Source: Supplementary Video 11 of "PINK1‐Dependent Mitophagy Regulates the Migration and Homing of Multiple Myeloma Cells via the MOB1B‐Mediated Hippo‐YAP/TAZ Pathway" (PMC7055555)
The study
The authors change the level of PINK1, a mitochondrial kinase that acts in mitophagy (the removal of mitochondria by autophagy), in human multiple myeloma cells, and test what this does to cell migration and to homing to bone marrow in mice.

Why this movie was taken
It is the empty-vector control of a set of three; the other two use cells overexpressing PINK1, and cells overexpressing PINK1 plus a PINK1 shRNA. MM.1S human myeloma cells carrying the empty vector were labelled with the lipophilic dye DiR (shown in blue) and injected into the tail vein of immunodeficient NSG mice. The calvarium (skull roof) of an anaesthetised live mouse was filmed by intravital confocal microscopy about 2 h after injection. Single panel; printed labels mark the central vein (bottom centre) and a lateral region on each side. The paper also used green FITC-dextran for vessels, but no green is evident in the two frames checked. Scale bar 100 µm. The video is described as real time; no clock is printed and the frame interval is not given.

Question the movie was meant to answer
Where in the calvarium are the labelled control cells found about 2 h after injection, and do they move?

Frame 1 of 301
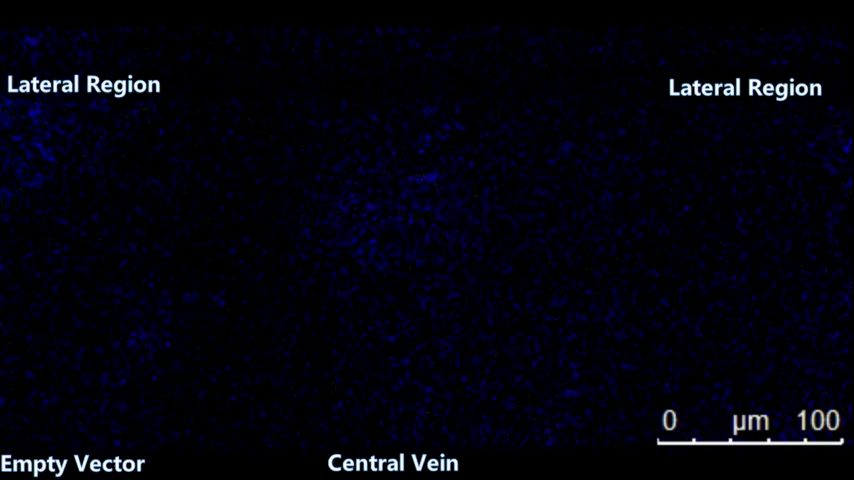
Human MM.1S myeloma cells, injected into a tail vein about 2 h ago, have had time to circulate through the mouse and reach the skull marrow, a thin vascular tissue lying in bone on either side of a large central vein. In other work, homing myeloma cells slow and arrest on sinusoidal endothelium, guided largely by CXCL12 acting on CXCR4 and by integrins such as VLA-4, then squeeze through the vessel wall into the marrow. That crawling demands actin remodelling and energy, which is where PINK1, through mitochondrial quality control, might matter. These empty-vector cells keep their own PINK1 level and set the baseline for the overexpressing cells.

At this moment few, if any, myeloma cells can be identified with confidence. DiR sits in the membranes, so a whole cell should appear as a compact body roughly 10–15 µm wide; most of the signal is much finer speckle, probably detector noise or tissue background. The best candidate is a short streak of about cell length in the central vein region, with looser, brighter patches there and in one lateral region. Without visible dextran, I cannot say whether any candidate is inside a vessel or in marrow, and one frame cannot show movement.

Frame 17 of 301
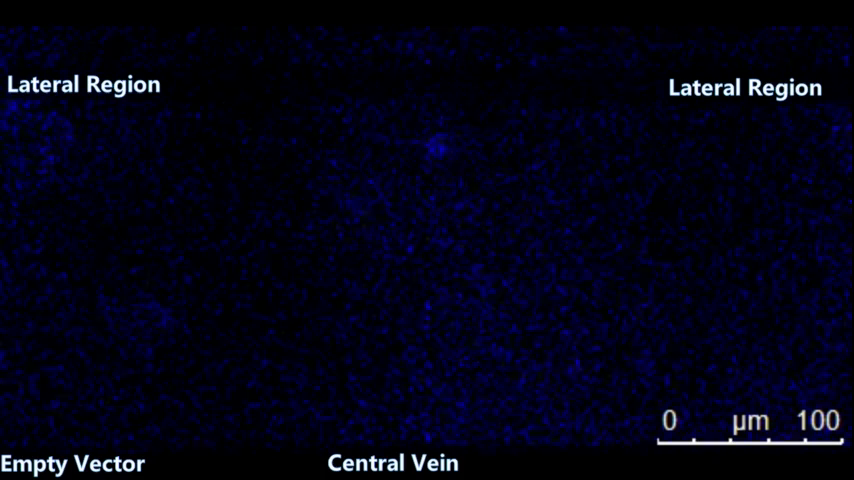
A myeloma cell, or another fixed source, has probably come into focus in the central vein region: a compact, roughly cell-sized DiR signal, 10–15 µm across, now stands out there and was not evident in the frames just before. Background also rises across the centre at this step, after climbing slowly through the last few views. That coupling suggests that the tissue shifted and uncovered something already present, for instance a cell arrested on endothelium. A cell carried through by blood would look similar in a single view, and a noise cluster is not excluded.

The short streak I named earlier as the best candidate did not persist, so it was not a stably arrested cell; it was either noise or something passing.

The loose patch in one lateral region keeps its place while its speckles change. It probably reflects a fixed source, such as tissue autofluorescence or out-of-focus labelled cells, but no cell outline is resolved. So far these control cells show no clear lodging or crawling.

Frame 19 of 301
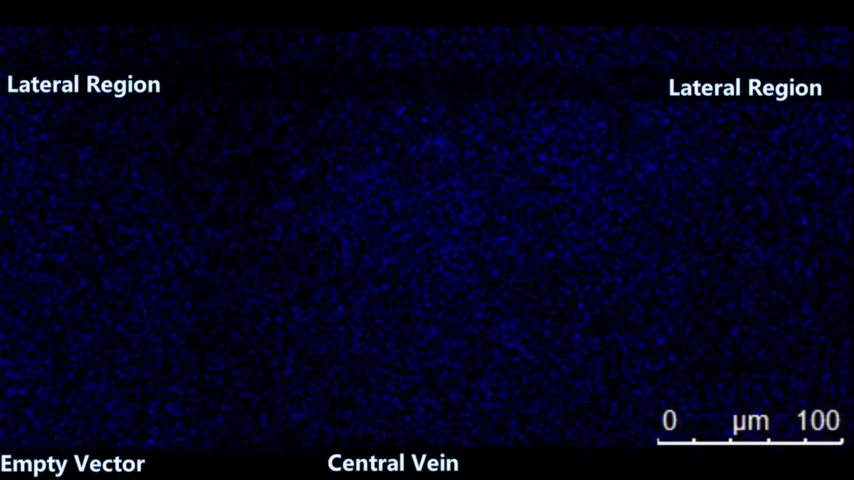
The possible myeloma cell in the central vein region has almost gone, leaving only a faint point where the compact DiR signal stood. It held for one further frame, but the whole speckle pattern in that frame is unchanged, so this is probably a repeated image and not evidence that the cell paused. A cell carried off by blood would fit the loss. However, the speckle brightened across the centre and one side at the same step, so a small shift of focus, for instance from the mouse's breathing, could also have hidden a cell that stayed put. The faint remnant slightly favours that reading, though it is barely above the noise.

The loose lateral patch that I attributed to a fixed source has also faded into the background, which weakens that explanation unless focus changed. No control cell has yet been seen to travel, crawl or stay lodged.

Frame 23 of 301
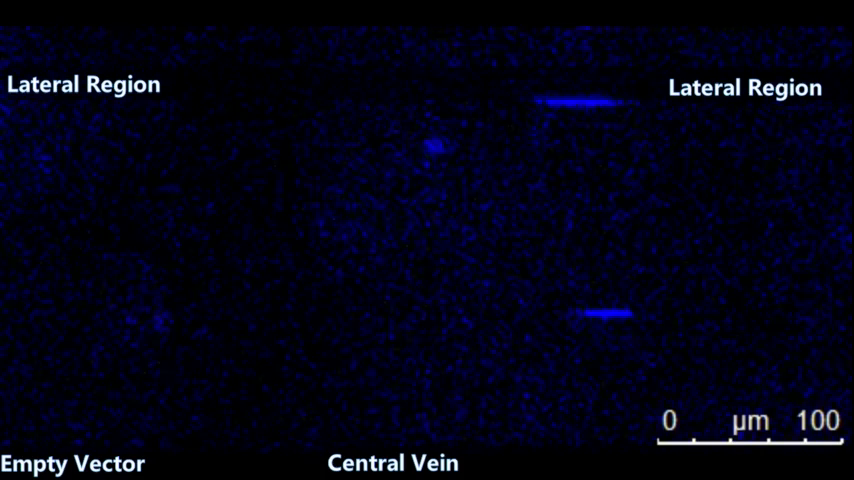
Blood is now probably carrying labelled myeloma cells rapidly through the central vein. Two intense DiR streaks, roughly 28 and 47 µm long but only about 4 µm thick, appear in a single step. Both lie inside a faintly brighter band about 150 µm wide that rises from above the vein label and probably marks the vein itself, not in the lateral region beyond it. They are too long and thin for resting cells of 10–15 µm, and fit cells that moved while the confocal scanned line by line; crawling would be far too slow. Both run along the scan lines, so they show fast transit without giving the direction of flow. They could be two cells or one caught twice, and a brief detector artefact is not excluded.

The compact signal nearer the middle of the vein region has returned where its faint remnant lay, as the central background falls again. This makes a passing cell less likely: it is probably a source held in place, perhaps a cell arrested on endothelium, that moves in and out of focus, although a fixed autofluorescent spot would look similar.

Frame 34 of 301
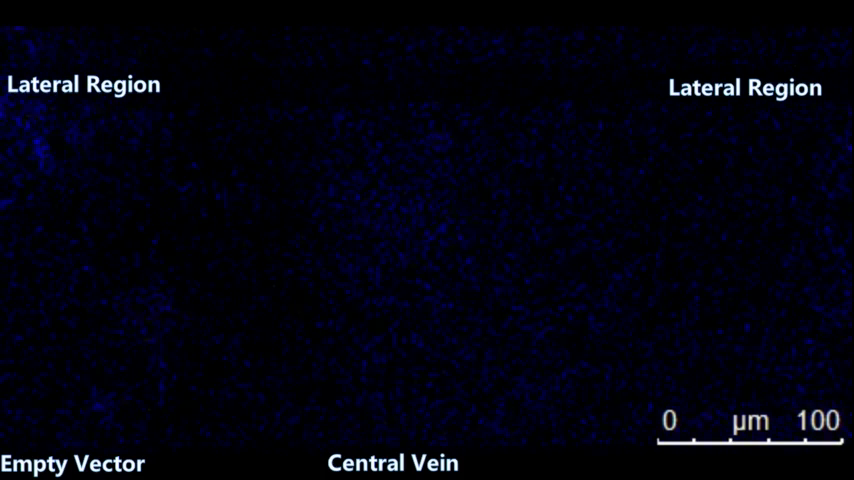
Labelled myeloma cells are probably still passing through the central vein, and at least one moved slowly enough to be imaged as a cell. After the two streaks vanished, a fainter DiR streak about 35 µm long appeared inside the vein band, followed by an intense compact body about 13 by 9 µm at the band's outer edge, the size expected of a myeloma cell. It stayed in place for one further frame, but the speckle there was repeated too, so this does not show that it paused. It was then gone, too abruptly for crawling. Slower flow next to the vein wall, or brief contact with its endothelium, could explain its rounder shape. These separate appearances make a detector artefact less likely, but cannot be joined into one cell's path.

The spot nearer the middle of the vein region fades gradually in place and is now lost as the central background settles, while the lateral patch on the other side has returned. This suggests changing focus rather than migration; neither is an established lodged cell.

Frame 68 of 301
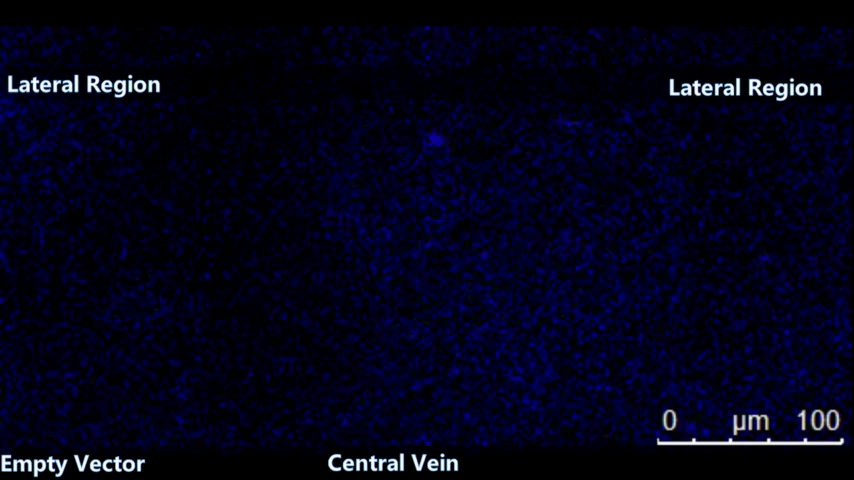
Blood is probably still carrying labelled myeloma cells singly through the central vein, with no sign of them settling. At least eight brief DiR signals, mostly 8–16 µm long and 4–6 µm thick, with fainter streaks somewhat longer, appear at scattered places in the vein band, each for one view. Two of them, separated by an empty view, occupy almost the same place near the far end of the band. Successive cells following one stream would do this; a cell that stayed should have been visible between them. None can be joined into a path, so direction cannot be read.

A body about 10 µm across has also built up over the last three views in the central vein region. It lies close to the spot seen earlier, and by the latest view within a few micrometres of it, and it brightens as the central background rises while the lateral patch fades, as it did before. Return to one place under the same conditions favours a held cell or autofluorescent spot brought back into focus over a newly arrived cell. Probably the tissue is moving, for instance with breathing. No crawling is visible.

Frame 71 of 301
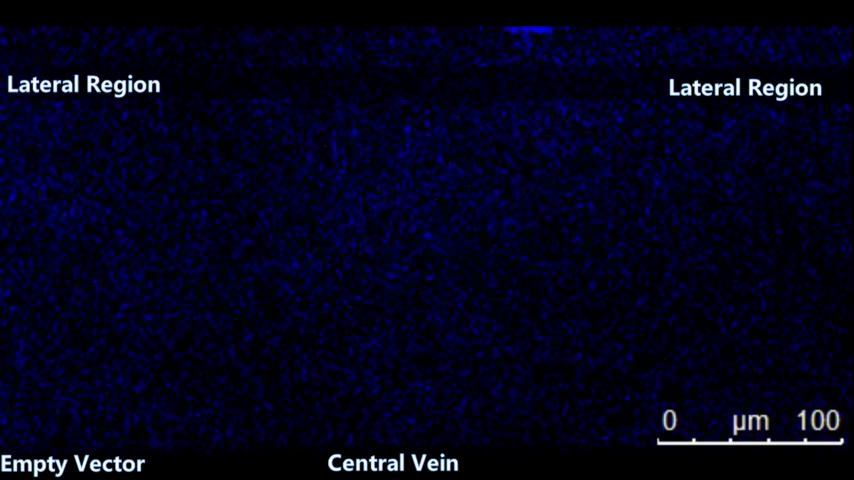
Blood is probably still bringing labelled myeloma cells through the central vein without holding them. An intense DiR streak about 24 µm long appears in one step at the field's far edge, in line with the vein band. It is too long for a whole resting cell merely cut by the edge, so a cell smeared by flow during the scan fits better. The edge may hide part of its thickness, and neither flow direction nor speed can be read.

The cell-sized body in the central vein region disappears at the same step. Speckle dims across the lower centre, brightens in the lateral region on the patch's side, and the patch itself is lost. Because the body had returned to the place of the earlier spot, the tissue has probably moved it out of focus; a cell swept away by blood is the less likely reading. Nothing links the body to the new streak.

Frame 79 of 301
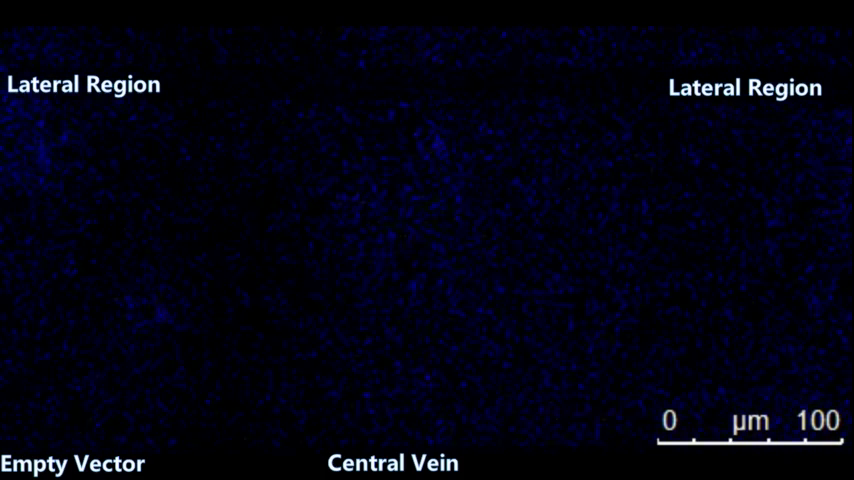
A myeloma cell may be held in the central vein region, the best sign so far of a control cell staying put. A faint DiR signal appears there, condenses into a body about 11 µm wide, close to whole-cell size, then fades to a remnant. It keeps its place to within a few micrometres while the surrounding speckle changes, and it is the place where the body was lost a few views ago. Blood flow should have carried a free cell away; arrest on endothelium fits, but a fixed autofluorescent spot does too.

Its timing points to tissue motion. The spot is lost while the background is at its height, sharpens as the background falls, and fades once it settles, the same order as in the first such episode about 50 frames ago. The animal's breathing could carry the tissue through the focal plane in this way.

Blood is probably still carrying other cells past. The intense edge streak is gone, and a fainter, thin streak crosses the outer part of the vein band for one view, though it is barely above the noise. The lateral patch returns as the central speckle dims. No cell visibly crawls.

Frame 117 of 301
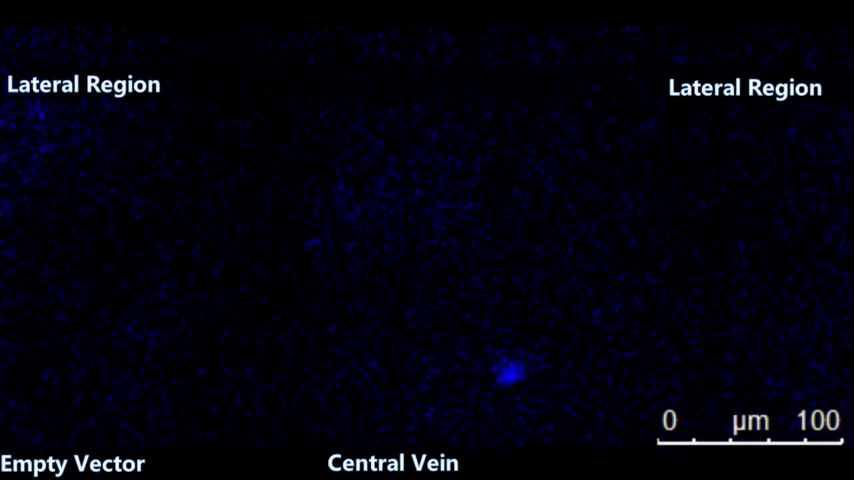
Labelled myeloma cells are now passing both through the central vein and through one lateral region, and none is seen to settle. In the lateral region that had shown only a loose patch, a compact DiR body about 12 by 9 µm appears, loosens to about 20 by 11 µm almost in place, and is followed one image later by a much brighter body about 17 by 25 µm some 40 µm farther toward the end with the vein label; then that area is nearly empty. This is probably one cell or small clump carried along a vessel, or two arrivals on the same route. If the film plays at an ordinary 25–30 frames per second, that step is about half a millimetre per second, somewhat above blood speed measured in other calvarial sinusoids (0.1–0.3 mm/s, PMC7156750) and far too fast for crawling.

In the vein band, at least eight separate bodies or short streaks come and go, each for one view. They include two pairs and a tapered body about 28 µm long, probably drawn out by flow during the scan. The last is a rounder body about 15 µm across, perhaps a slower cell.

The spot held in the central vein region is lost as the background stays low, as after its first episode, so its loss is weak evidence against arrest.

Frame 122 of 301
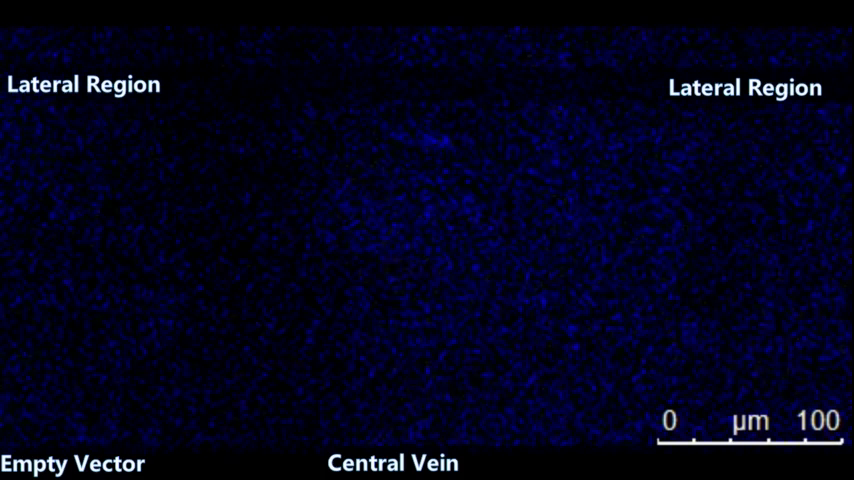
Blood has probably carried the rounder, cell-sized myeloma body out of the central vein view. It vanishes in one step while the loose lateral patch and the surrounding speckle barely change, so a focus shift is a weaker explanation here, and crawling would be far too slow.

The held source in the central vein region returns. A faint DiR signal grows there from a point into a cluster and now a streak about 20 µm long, staying within roughly 8 µm, in the place where the earlier body twice came and went. An arrested cell would do this, but so would fixed autofluorescence. A dim, rounded signal about 10 µm across, between the patch and the central vein, brightens at the same time and is then lost.

Background now rises across the field as the lateral patch fades, the third such rise at intervals of about 50 frames. So regular a rhythm fits breathing, which would lift the tissue through the focal plane each time. The patch's loss is therefore not evidence of migration. No control cell visibly crawls.

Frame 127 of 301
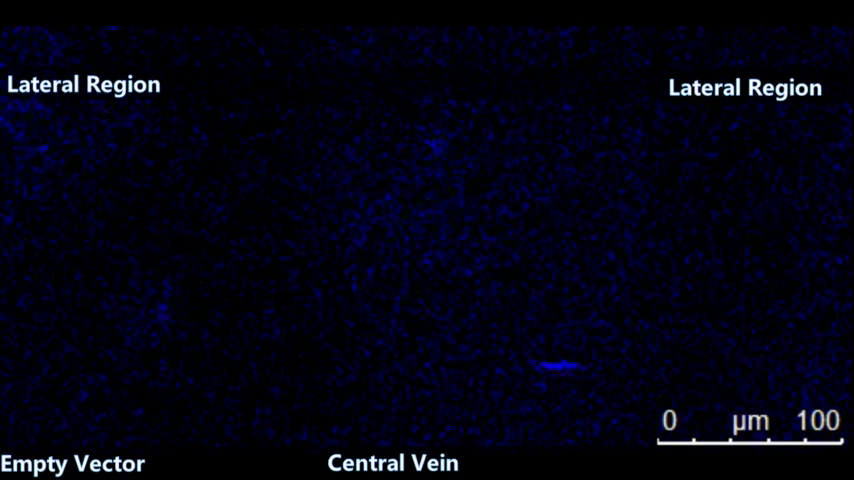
Blood is probably carrying another labelled myeloma cell through the central vein. A DiR streak about 28 µm long and 5 µm thick appears in the outer half of the vein band in one step, with no cell visible in that spot just before. As with earlier streaks, this fits a cell smeared by flow during the scan. A single view cannot give its direction or speed.

The held source in the central vein region has shrunk from a streak to a loose cluster about 10 µm across, but it keeps its place while the speckle changes. That strengthens the case for a stationary source, either an arrested cell or fixed autofluorescence. The shrinkage fits changing focus better than crawling, because its centre barely moves.

Faint signal also returns on the loose patch's side as central background falls, again suggesting tissue motion. A small spot between there and the vein is too weak to call a cell. No control cell visibly crawls.

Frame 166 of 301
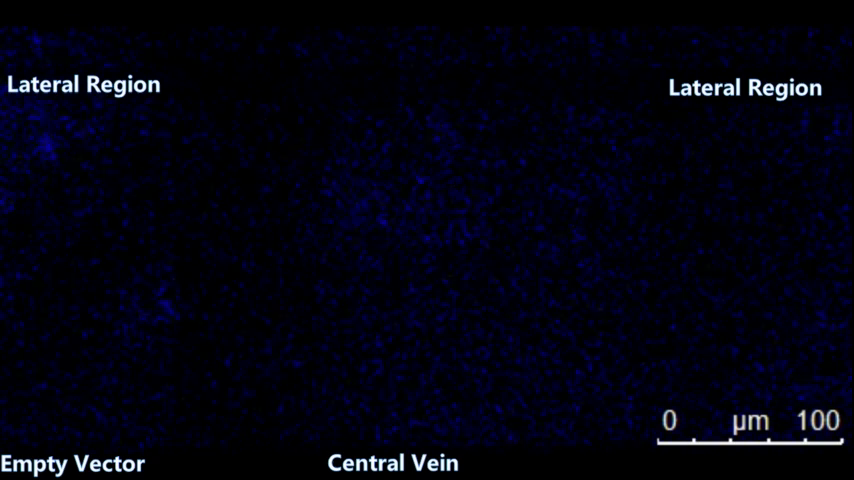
Blood is probably still carrying labelled myeloma cells through the central vein, in a burst and then a lull, leaving no clear cell behind. After the last streak vanished, two DiR streaks about 18 and 28 µm long appeared together in the vein band, probably two cells smeared by flow or one caught twice. Soon afterwards an intense body about 22 by 11 µm, with a ragged outline, stood in the middle of the band for one image, and a streak about 19 µm long followed nearer its outer edge. The body is thicker than the streaks, so it could be a slower cell, a pair or a small clump. Nothing links these signals, so direction cannot be read. About 20 frames then pass with no strong passage before a short streak appears at the field's far edge.

The held source in the central vein region fades early as the background settles and only a weak trace shows near the end, the pattern it followed before, so arrest remains possible. The small spot I called too weak to be a cell recurs at nearly the same place, and the loose lateral patch now condenses to about 12 µm. Both suggest fixed sources, either held cells or autofluorescence, drifting through focus. No control cell visibly crawls.

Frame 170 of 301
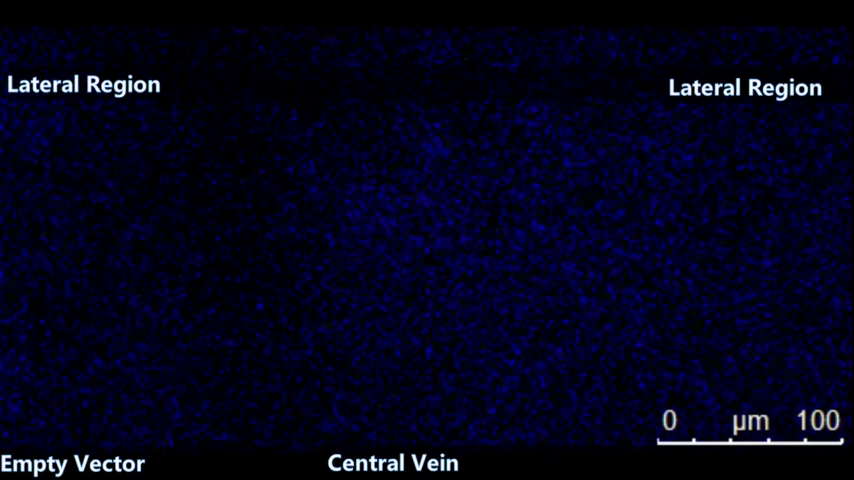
No myeloma cell visibly arrives to stay or crawls over this short interval; the marrow has probably just moved through focus. The loose lateral patch, which had condensed to about 12 µm, and the small recurring spot between it and the central vein first loosen, then both sink into the background as speckle rises across the centre and the opposite side. This is the fourth such rise, again about 50 frames after the last. Two separate sources fading together in a regular rhythm fit breathing better than two cells leaving at once. It leaves open whether they are held cells or autofluorescence.

A small DiR signal about 8 µm wide and 4 µm thick appears in one step at the place of the held source in the central vein region, is repeated with its surrounding speckle, then fades to a faint haze within about 5 µm. It is smaller than a whole cell, so it is probably the edge of that source entering focus, which supports something that stays put but does not show that it is a cell. No new flow streak appears.

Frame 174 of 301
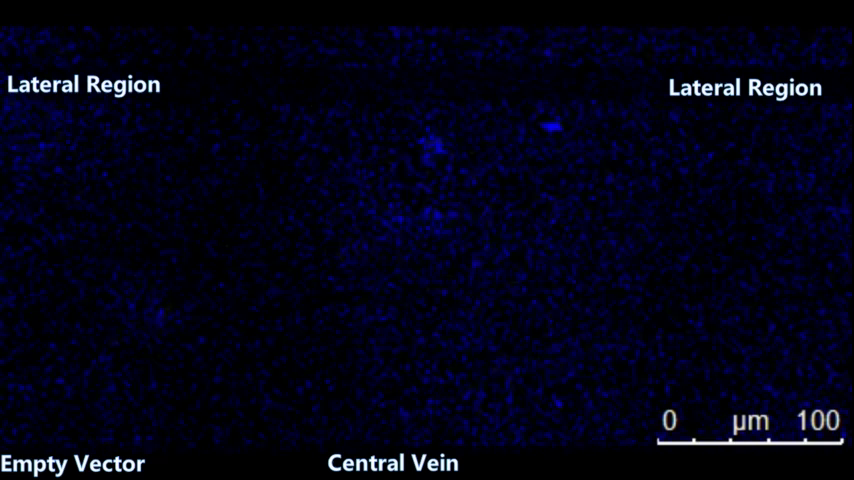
A labelled myeloma cell has probably just been carried into view in the central vein. An intense DiR body about 11 µm long but only 5 µm thick appears in the vein band in one step, with no signal above background there just before. It is shorter than most of the earlier streaks, so it could be a slower cell only slightly smeared by flow, or the edge of a cell cut by the focal plane. One view shows neither direction nor whether it stays.

Nearer the middle of the vein region, a loose DiR cluster about 12–15 µm across forms where only faint haze lay four frames ago, after that haze had sunk into the background. This is the held source again, sharpest as the background falls from its height, just as in earlier rounds. Its return supports a source that stays put, either an arrested cell or autofluorescence, uncovered by tissue motion. The same motion could also have revealed the compact body. No cell visibly crawls.

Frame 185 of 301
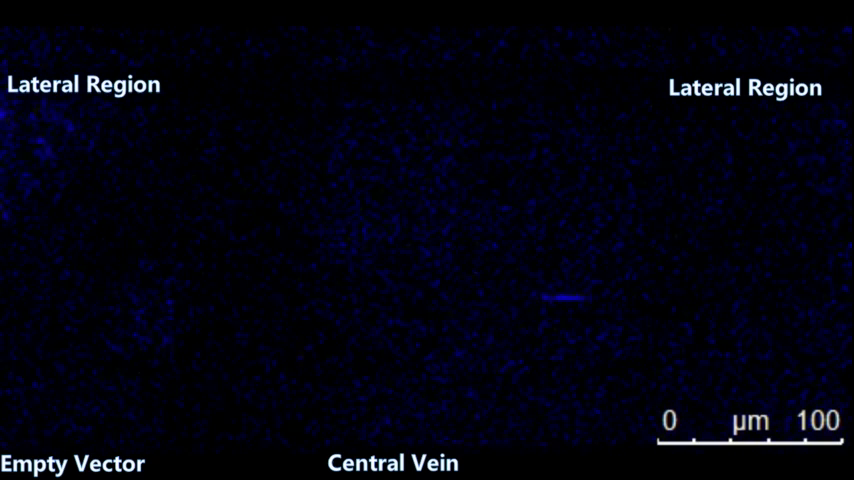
Blood is probably still carrying labelled myeloma cells through the central vein without leaving them there. The compact DiR body in the vein band is gone at the next view, so it did not lodge. After a stretch with no strong signal in the band, an intense streak about 26 µm long and only 3 µm thick appears roughly 90 µm away. Its thinness fits a cell crossing during just a few scan lines, so its orientation need not follow the vessel. Nothing links it to the earlier body.

The held source in the central vein region shrinks to a spot about 5 µm wide within roughly 4 µm of its former centre, then fades to haze and is lost as the background settles. That fits a source leaving focus better than crawling, but does not establish arrest.

On the loose patch's side, diffuse signal strengthens and persists over some 40–60 µm while central background dims. That is too broad for one cell; focus drift onto autofluorescent tissue or several blurred cells is likelier.

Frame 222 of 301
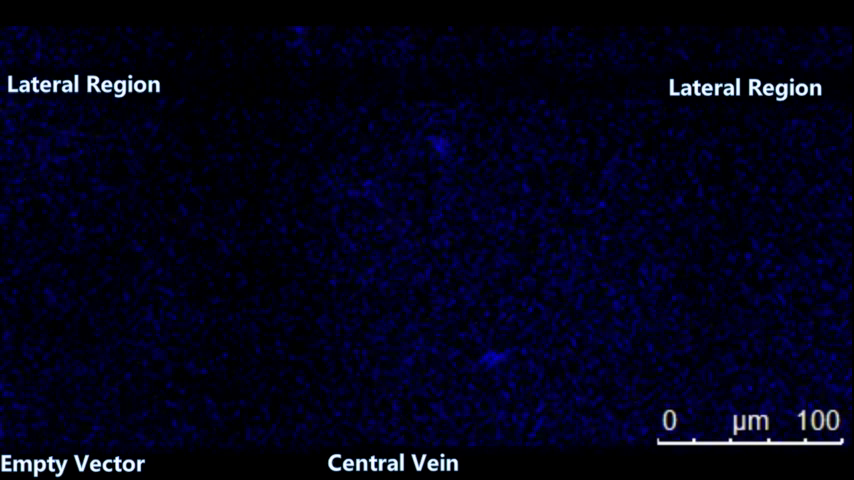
Blood has probably carried a run of labelled myeloma cells through the central vein, and one body now near the vein label may be moving slowly. After the thin streak vanished, an intense body about 14 by 9 µm and a streak about 18 µm long appeared together for one image. Later, after a lull, two streaks about 30 and 28 µm long followed at opposite ends of the vein band. Then a body only 9 µm wide but about 31 µm long, drawn out along the vein, stood at the band's outer edge for one image. Its position and shape would fit a cell, or two in line, travelling beside the vein wall.

The streak of the first pair crossed the site of the held source, but was far brighter and was gone in the next image, so it was probably a cell passing there. The held source itself has now returned, 10–12 µm across, as background rises across the field and the lateral signal sinks, as in every earlier round.

The body nearer the vein label, now about 15 by 9 µm, was already present one image ago some 5 µm away, so it was not simply uncovered at this step. No control cell visibly crawls.

